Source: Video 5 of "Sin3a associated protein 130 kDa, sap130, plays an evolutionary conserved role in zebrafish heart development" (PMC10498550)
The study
The authors ask what the two zebrafish sap130 genes, sap130a and sap130b, do in the developing heart. The mammalian SAP130 protein belongs to the SIN3A/HDAC chromatin-modifying complex. They compare wild-type embryos with maternal-zygotic mutants of each gene.

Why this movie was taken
It is one of five light-sheet recordings (S1-S5) of live heart contractions, used to estimate ventricle size at the most filled and most emptied points of the beat. The embryo is 48 h post fertilization, anaesthetised, in agarose, in lateral view with anterior to the left. The myl7:EGFP transgene labels the heart, shown here in greyscale. Single panel, 100 frames, some repeated; recordings were made at 50-75 frames per second. No clock or scale bar is printed. The file has no descriptive caption; by file order it may be a sap130b mutant, but the genotype is not certain.

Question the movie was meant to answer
How do the wall and the enclosed space of the ventricle change during the heartbeat, by how much, and how regularly?

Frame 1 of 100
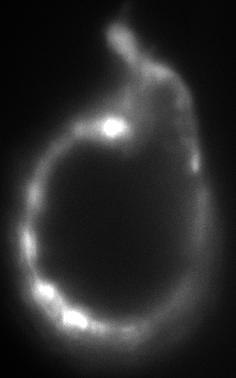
The heart chamber in view is most likely the 48-hour ventricle, a pump whose wall is still roughly one cardiomyocyte thick. The myl7 promoter drives EGFP in these muscle cells, so the glowing ring is myocardium in optical section. Blood, endocardium and any cardiac jelly between endocardium and muscle are unlabelled, so the dark interior slightly overstates the true blood space.

In zebrafish at this stage, excitation normally spreads from the inflow end of the atrium, slows at the atrioventricular canal, then sweeps the ventricle. Calcium release shortens the cardiomyocytes, and because they are joined in a closed sheet, the ring tightens and ejects blood; relaxation lets atrial inflow stretch it again. The recording tests how far and how regularly this wall moves, and so whether losing a SIN3A/HDAC-associated Sap130 protein alters chamber size or pumping. This embryo's genotype is uncertain.

The ventricle now looks relaxed and well filled: its wall is thin and smoothly bowed around a wide cavity, which narrows toward a neck that is probably an inflow or outflow junction. Only later frames can confirm that this is near end-diastole. The brightest cells probably hold more EGFP or present more thickness to the light sheet; brightness does not report contraction.

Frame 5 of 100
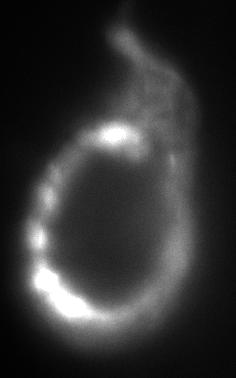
The ventricle has gone into systole after a last brief phase of filling. Its lower wall first moved outward and the cavity lengthened slightly while its width held, so frame 1 was late filling and maximum filling came about one frame later; by frame 3 the chamber was already narrowing. The cardiomyocytes then shortened together, drawing both side walls and the lower wall inward. The cavity is now about a quarter narrower but only about an eighth shorter, so most of this early squeeze runs across the chamber.

The wall should thicken when cells of nearly constant volume shorten along a closed sheet, and the side opposite the brightest cells does look broader. That side is also blurred, so true thickening is only hinted at here. The bright cells have crowded into a continuous patch, although movement through the light sheet could contribute.

Near the neck, the myocardial lip now reaches toward the opposite wall and hazy signal fills the passage. The junction may be constricting, or muscle may be swinging into the optical plane; blood flow itself is unseen. No activation wave is resolved.

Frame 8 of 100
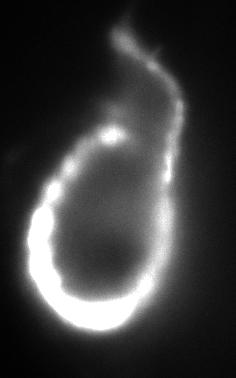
The ventricle is still in systole, but this stretch is gentler: the cavity hardly changes at first, then narrows by roughly 10 to 15% with slight shortening. Both sides now share the narrowing of the cavity. On the bright side the inner face advances while the outer edge stays nearly in place, as expected if shortening cardiomyocytes thicken inward. On the opposite side the outer edge appears to move much farther than the inner face, but that wall is also coming into focus, so part of its shift is optical. The rounded lower end lifts a little.

Strong EGFP now runs around the lower end and up both sides. At 50-75 frames per second, three frame steps last about 40-60 ms, far too brief for new EGFP synthesis. Bright cardiomyocytes have probably moved into the light sheet as the ventricle turned or shifted, with thickening contributing, so the saturated band overstates wall thickness.

At the neck, the lip draws back, the haze clears and the far wall sharpens. This weakens my earlier constriction reading. An outflow path opening during ejection would fit, but a changed section plane is equally plausible.

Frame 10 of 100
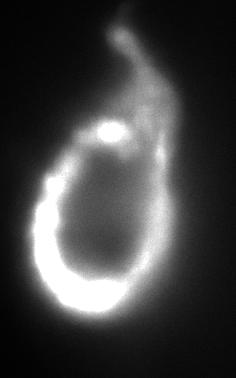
The ventricle is still emptying, and systole now draws its rounded lower end toward the neck as well as squeezing it across. The cavity loses roughly 15% of both length and width, at a fairly even pace: the lower wall rises by a similar amount in each frame step while both side walls close in. The earlier, mainly crosswise squeeze has therefore become more lengthwise, probably because cardiomyocytes at the lower end are now shortening strongly, or because late emptying pulls the whole chamber toward its neck.

The bright side's inner face keeps advancing about as far as the opposite one. The lower wall bulges inward, as packed, shortened cells would, although saturation hides true thickness.

In the last step the neck abruptly fills with hazy myocardial signal and its far wall blurs. A late constriction is possible, but such a sudden change fits grazing muscle rolling into the light sheet at least as well. With no re-expansion yet, end-systole is unconfirmed.

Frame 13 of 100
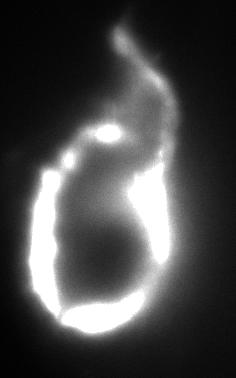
The ventricle passes through end-systole, and different parts of it turn around at different times. The lower wall is already descending from frame 10, fastest in the last step, and the cavity gains roughly 20% in length. Yet its upper half keeps narrowing through frame 12, so the enclosed area in this section hardly grows until the last step. End-systole is therefore best placed across frames 10 to 12, with reshaping before clear refilling. Falling cytosolic calcium probably lets the lower cardiomyocytes lengthen first as recoil and atrial inflow push the wall out, though neither calcium nor blood is visible.

The lower wall's inward bulge flattens. The continuous bright band separates into patches, with a narrow dim gap where the side and lower walls meet. Stretching probably spreads cells that had crowded together, exposing a cell border or a weakly expressing cell, although a shifted section could also do this.

The upper narrowing comes from a bright wedge that swells in from the opposite wall over two frames while that wall's outer edge drifts slightly outward. Muscle rolling into the light sheet explains this sudden brightness better than a local contraction, though late shortening there is not excluded. The neck haze clears partly and then returns, so it is a poor guide to valve or junction state.

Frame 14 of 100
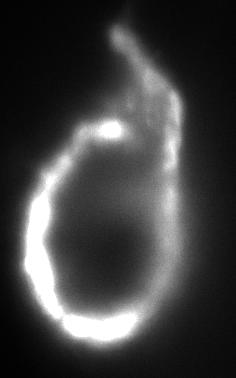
The ventricle is filling quickly, and it now widens more than it lengthens, reversing the balance of the first part of relaxation. Both side walls bow outward within one frame step while the lower wall keeps descending. Mid-cavity width grows by roughly a quarter, length by less than a tenth. Atrial inflow, helped by elastic recoil, is probably stretching relaxing cardiomyocytes around the chamber; the brightest side wall is thinner, as stretched cells of constant volume should be.

Some of the apparent widening is a section effect: the bright wedge on the opposite wall vanishes at once, leaving a thin, dim wall. Losing both bulk and brightness so fast supports muscle rolling out of the light sheet over local contraction. Still, both walls' outer edges also move outward, so expansion is real.

The narrow notch between side and lower walls persists without widening, favouring a fixed cell border or dim cell over a gap opened by stretch.

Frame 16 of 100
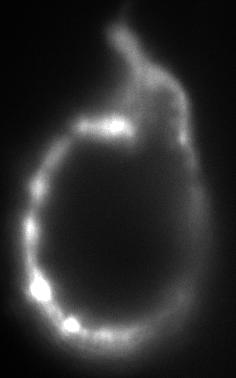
The ventricle keeps filling, mainly by widening. Mid-cavity width grows by about a third, half to two-thirds of it in the first step, against about an eighth in length, so expansion is steady or beginning to slow. Atrial inflow is probably still stretching the relaxed cardiomyocytes, with any slowing as recoil is spent or wall tension rises. The opposite wall bows out most, but it is so blurred that its true edge is uncertain.

The bright side wall thins and its continuous band resolves into separate beads. In a sheet stretched to one cell thick, these are probably thicker, perhaps nucleus-containing, cell bodies joined by flattened margins, though a shifted section could select different cells. The notch I called fixed moves toward the lower wall and then cannot be followed, weakening that reading.

The interior also darkens, as expected if the muscle above and below the light sheet moves away and the chamber deepens too. End-diastole is not yet confirmed.

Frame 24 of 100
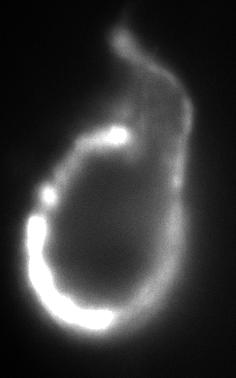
The ventricle finishes filling, holds its largest size briefly, then starts a second systole. The chamber changes little from about frame 17 to 19, which confirms end-diastole there, about one beat after the maximum near frame 2. Shortening cardiomyocytes then narrow the cavity by roughly a quarter, with little change between frames 20 and 21 but a steady loss in each step afterwards, and shorten it by about an eighth.

Contraction begins with a shift of the whole chamber: between frames 20 and 22 the lip and the lower wall both move away from the neck, so the cavity narrows without shortening. Only then does the lower wall rise, mostly in the last step. The neck is therefore not a fixed anchor; early squeezing or the unseen atrium could drive this shift.

The squeeze is again uneven. The wall opposite the brightest cells moves inward most, the lower bright wall barely shifts, and the upper bright side flattens inward.

The interior brightens, probably as muscle above and below the light sheet closes in. The beads merge into a saturated band again, but two had already drawn together at full filling, so section shifts contribute and my one-bead-per-cell-body reading weakens.

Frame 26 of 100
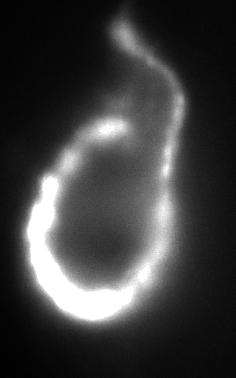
The ventricle is still in systole, narrowing by another 15% or so at mid-cavity. The inner faces of the two sides now contribute about equally, although the outer edge of the wall opposite the brightest cells moves in much more than the bright side's. The cavity shortens only slightly, because the lip, which moved down earlier, now rises along with the lower wall. Much of that wall's rise is therefore the whole chamber shifting toward the neck, perhaps pulled by contracting muscle. Its inner edge rises farther than its outer edge, by up to twice, as expected if shortening cardiomyocytes thicken inward, though saturation exaggerates this.

The saturated band first swells inward at its lower end, then extends around the bottom toward a newly bright cell or cell cluster. On the upper side, the isolated bead rises and joins the band. Crowding of shortened cells and tissue turning into the light sheet both probably contribute.

The far wall sharpens and the neck stays fairly clear, as in the first systole, suggesting that this combined squeeze and shift recurs with each beat. End-systole is not yet evident.

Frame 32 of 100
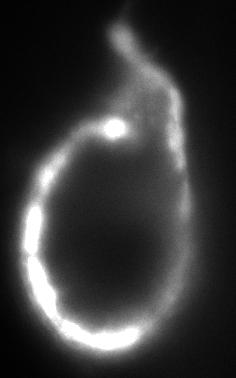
The ventricle reaches end-systole near frames 29 to 30, then refills rapidly. Before that, mid-cavity narrows by another 15% or so, and the lower wall dips a little before its final rise. About four-fifths of the section's emptying was already over by frame 26. From frame 30, the cavity lengthens by roughly a seventh in each step, while mid-cavity width grows by about a fifth and then more than a quarter. Calcium removal, elastic recoil and atrial inflow probably drive this.

At end-systole the lower wall's inner face flattens and meets the bright side wall at a corner, probably where packed cardiomyocytes bulge inward. Stretch then thins the wall and splits the saturated band at that junction, as in the first beat. This again favours a lasting cell border or dim cell there.

The opposite wall thickens and brightens, then abruptly fades during filling. Its repetition suggests beat-linked rolling through the light sheet. Fast widening recurs about 17 to 18 frames after the first beat's, and no neighbouring frames are identical, so successive beats look regular.

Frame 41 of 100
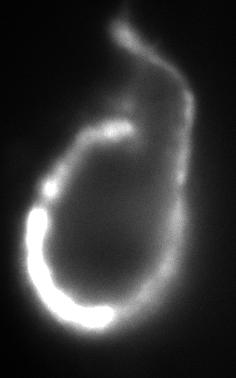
The ventricle finishes its second refill and enters a third systole. Fast filling ends by about frame 33, but the chamber does not simply stop: it keeps widening to frame 36 while it shortens slightly, so it rounds up at nearly constant area. That marks end-diastole near frame 36, roughly 17 to 18 frames after the last. During this rounding, the lip and lower wall shift toward the neck, perhaps because the contracting atrium, out of view, tugs on their junction; tilt could also explain it.

Systole repeats the second beat's order: the opposite wall moves in while the lip and lower wall both shift away from the neck, then the lower wall rises and the lip recovers. By frame 41 the cavity is about a quarter narrower but only some 10 to 15% shorter, so timing and depth look reproducible.

The wall beside the neck stays bowed outward and the passage clears while the body squeezes, which would suit ejection through an open outflow, though flow is unseen. Two bright beads at the lower corner persist through filling, then swell and merge, suggesting distinct cells crowding as the sheet shortens, with section shifts adding brightness.

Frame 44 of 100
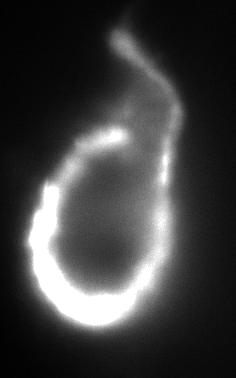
The ventricle continues its third systole, narrowing at mid-cavity by roughly another fifth and shortening by about an eighth. The wall opposite the brightest cells again moves most, but the bright side now moves in too. The lower wall's inner face rises steadily while its outer edge barely moves, as expected if shortening cardiomyocytes thicken inward; saturation exaggerates this. Band extension around the lower end and joining of the isolated bead repeat frame 26, eighteen frames earlier, supporting a regular beat.

The lip and neck first drop together, then recover slightly, so part of the shortening is the neck end being drawn down. The neck's far wall moves inward and its passage narrows and grows hazy, weakening my frame 41 suggestion of an open outflow; section tilt could contribute.

In the opposite wall, a dim pinch persists between two brightening stretches while moving with the wall, probably a cell border or weakly expressing cell. End-systole is not yet evident.

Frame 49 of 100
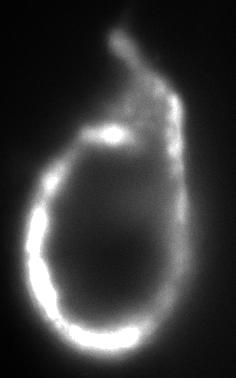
The ventricle completes its third systole near frames 46 to 47, about 17 frames after the last end-systole, and is refilling fast by frame 49. Final narrowing is only about a tenth, and length barely changes because the lip and lower wall rise together: most ejection was already over.

Relaxation starts at the lower wall, which descends first. The cavity then lengthens by about an eighth per step, while widening jumps from about an eighth to nearly a third in the last, as recoil and inflow probably stretch the relaxed cardiomyocytes. The bright wall's inner face retreats much more than its outer edge, suggesting wall thinning, exaggerated by lost saturation.

The lower wall's flat face, its corner and the split there all recur, supporting a lasting cell border or dim cell. The opposite wall again brightens, then fades as it moves out. In the neck, the haze now resolves into strands and specks, favouring grazing muscle over a closing junction.

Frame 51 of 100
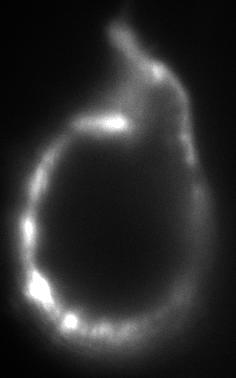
The ventricle passes from fast to slower filling in its third refill. Mid-cavity width grows by roughly a fifth to a quarter, mostly by frame 50, about 17 frames after the same slowing in the previous beat. Length barely changes: the lip rises first and the lower wall follows in the last step, so the whole chamber shifts toward the neck. That shift also recurs; a tug from the unseen atrium or tilt could cause it.

The stretched bright wall thins and its band separates, leaving the same pair of beads at the lower corner. This supports distinct cells or cell clusters. The lower wall's bright stretch instead fades almost in place within one step, too abruptly for thinning alone, so that muscle probably leaves the light sheet.

Beside the lip, the neck's far wall moves outward and the passage widens and darkens. Atrial inflow or general chamber stretch would fit, but flow direction is unseen. End-diastole is near but unconfirmed.

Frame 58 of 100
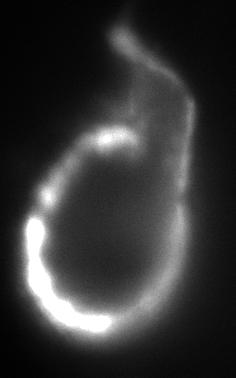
The ventricle completes its third filling and starts a fourth systole. Its size changes little through about frame 53, marking end-diastole roughly 17 frames after the last. The cardiomyocytes then shorten, and by frame 58 the cavity is about a fifth narrower but only about a tenth shorter, much as at frame 41, so beat timing and depth still look regular.

The opposite wall again moves in most. This time the lower wall's inner face rises steadily from about frame 55, more than its outer edge, and the lip's clearest descent follows only in the last step. The lip-first order of the previous two systoles is therefore not fixed. Beside the lip, the far wall bows slightly outward as the chamber body squeezes. Ejected blood could be distending a compliant neck, but tilt is also possible and flow is unseen.

At full filling, the upper lower-corner bead dims and resolves into a body plus a small speck, so that bead may not be a single cell as I suggested; a section shift could also reveal this. The beads then swell and fuse. The opposite wall's dim pinch returns, supporting a lasting cell border or weakly expressing cell.

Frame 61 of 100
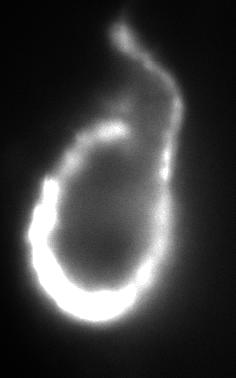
The ventricle continues its fourth systole at a steady pace, narrowing by roughly a tenth per step, or nearly a quarter in all, while shortening only about 10%. The opposite wall's outer edge again moves most, but the inner faces of the two sides now advance by similar amounts. The stage matches frame 44, 17 frames earlier, so timing and pattern remain regular.

Wall thickening comes before lift at the lower end. Its inner face first rises while the outer edge barely moves; in the last step both rise almost together, and the lip rises too. Shortening cardiomyocytes probably thicken inward first, then the whole chamber shifts toward the neck, although saturation exaggerates the thickening.

A bright cell or cluster appears in the opposite wall before the band reaches it, as that blurred wall becomes speckled. Crowding alone would not explain this, so muscle probably also enters the light sheet. The dim pinch travels inward with the wall, again favouring a tissue feature.

The neck's far wall now moves inward, so any outward distension at frame 58 was brief.

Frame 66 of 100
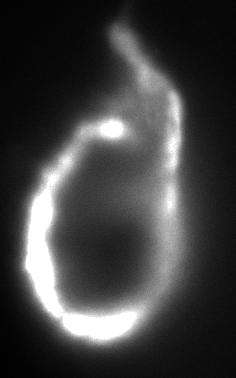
The ventricle finishes its fourth systole near frames 63 to 64, about 17 frames after the last end-systole, then relaxes and refills fast. The final squeeze narrows the mid-cavity by roughly another sixth, slowing at the end, with little shortening.

The lower wall recovers first: it descends from about frame 63, and the cavity then lengthens by about a tenth per step while width barely changes. Widening waits until the last step, then reaches roughly a fifth to a quarter. The lower cardiomyocytes may relax earlier, but the chamber could also be partly changing shape before much inflow arrives; one section cannot measure volume.

While the lower wall descends, the opposite wall saturates and bulges inward, although its outer edge holds or drifts outward, then fades abruptly. That favours muscle rolling through the light sheet over prolonged local contraction. The bright wall thins as it is stretched, and the split at the lower corner reopens at the same phase as in frame 49, again favouring a lasting cell border or dim cell.

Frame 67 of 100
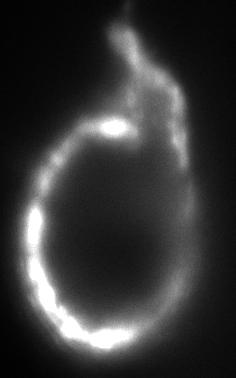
The ventricle is still filling fast, now more by widening than lengthening: mid-cavity width grows by roughly a fifth in this one step, length by about a tenth. The gain in section area is close to that of the step before, so this is the second of two rapid filling steps. Atrial inflow and recoil are probably stretching relaxed cardiomyocytes around the chamber. Both side walls' outer edges also move outward, so the expansion is real, although the opposite wall's blur and fading inflate its share. A similar phase came near frame 49, 17 to 18 frames ago, so the beat remains regular.

The bright wall thins and breaks into beads, as stretched cells would, with lost saturation exaggerating this. The single corner split gives way to narrow points on either side of a bright cluster; I cannot tell which is the original, so its identity as one lasting border is less secure.

Neck haze again resolves, now into a strand joining the lip to the tissue above. It is probably junctional muscle entering the light sheet, beside a still-dark passage.

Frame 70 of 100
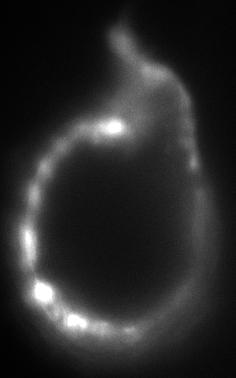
The ventricle passes from fast to slow filling in its fourth refill. Mid-cavity width grows by roughly a sixth to a quarter, depending on how the blurred opposite edge is drawn, with each step gaining about half as much as the one before. It nearly levels off by frame 70, about 17 frames after the previous full state. Inflow is probably tapering as recoil is spent and wall tension rises; end-diastole looks near, but only the next systole will confirm it.

The lower wall rises slightly late in this interval while the lip stays level, so the chamber rounds up. This weakens my frame 51 reading that the whole chamber shifts toward the neck at this phase.

The bright wall thins into beads, and the two lower-corner beads return at the same phase. This time the lower one becomes two-lobed, so it too may hold more than one cell. The adjoining lower wall again fades almost in place within one step, favouring muscle leaving the light sheet.

The neck's far wall moves steadily outward, stretching with the chamber, while the junctional strand blurs away.

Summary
The structure is most likely the 48-hour ventricle, a thin sheet of joined, myl7:EGFP-labelled cardiomyocytes around a cavity. Shortening cells tighten and thicken the wall to eject blood. Relaxation, probably helped by recoil and atrial inflow, stretches it again; calcium, blood and atrium are unseen.

Across all 100 frames, the ventricle contracted six times. It was fullest near frames 2, 17-19, 36, 51-54, 69-71 and 85-88, and emptiest near 10-12, 29-30, 46-47, 64, 81-82 and 98-99; frames 70-100 repeat the earlier pattern. Narrowing dominated each squeeze, with less shortening toward the neck. Emptying took about 10 frames, but refilling only about 5, followed by a short plateau while the chamber rounded up. Other work on embryos of this age also finds ventricular wall relaxation faster than contraction (PMC2291041).

The bright wall changed from separate beads when filled (frames 1, 70) to a saturated band when contracting. This reversal is too fast for EGFP synthesis; cell crowding and muscle moving through the light sheet probably both contribute.

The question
The movie answers this partly. Mid-cavity width falls by roughly 45% and length by about 25% per beat (for example, frames 53 to 64), and the cavity area in this section by about 60%. The wall thickens inward, but saturation and blur exaggerate both thickening and narrowing.

The rhythm is very regular: the whole heart image recurs every 17.4 to 17.5 frames, and beat intervals vary by only about half a frame. No frame repeats its neighbour, so at 50-75 frames per second this is roughly 170-260 beats per minute; the exact recording rate would fix it.

One shifting section without a scale bar cannot give true volume or ejection fraction. With uncertain genotype, the movie cannot show a sap130 effect. The four companion hearts also beat regularly and brighten when emptied, so neither feature is peculiar to this embryo.

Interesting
1. Unequal wall motion. From fullest to emptiest, the inner face opposite the brightest cells supplies roughly 60-65% of the narrowing, and its outer edge moves about three times as far as the bright side's. The imbalance is strongest early; in parts of mid and late systole both inner faces advance about equally (frames 8-10, 24-26, 58-61). Regional contractility, curvature, blur or whole-heart motion could explain it. The pattern is fairly certain, the cause is not. Gated 3D imaging with tracked cardiomyocyte nuclei would separate strain from displacement.

2. Lower end recovers first. Lengthening leads widening in all five completed refills (frames 10-14, 30-32, 47-49, 63-67, 82-84). In beats one and four this happens while a bright wedge of the opposite wall still narrows the upper cavity. Earlier local relaxation or passive reshaping is possible. I am fairly sure of the order. Calcium mapping with labelled blood cells would compare relaxation with inflow.

3. Recurring beads and dim borders. The lower-corner bead pair returns near full filling (frames 1, 18, 36, 51, 70), suggesting stable cell groups. Bead identity is uncertain. Thicker cell bodies or uneven transgene expression could cause it. Beaded walls also appear in companion movies, which argues against a cause unique to this embryo. Membrane and nuclear markers, plus an independent reporter in mutants and wild-type controls, would test this.

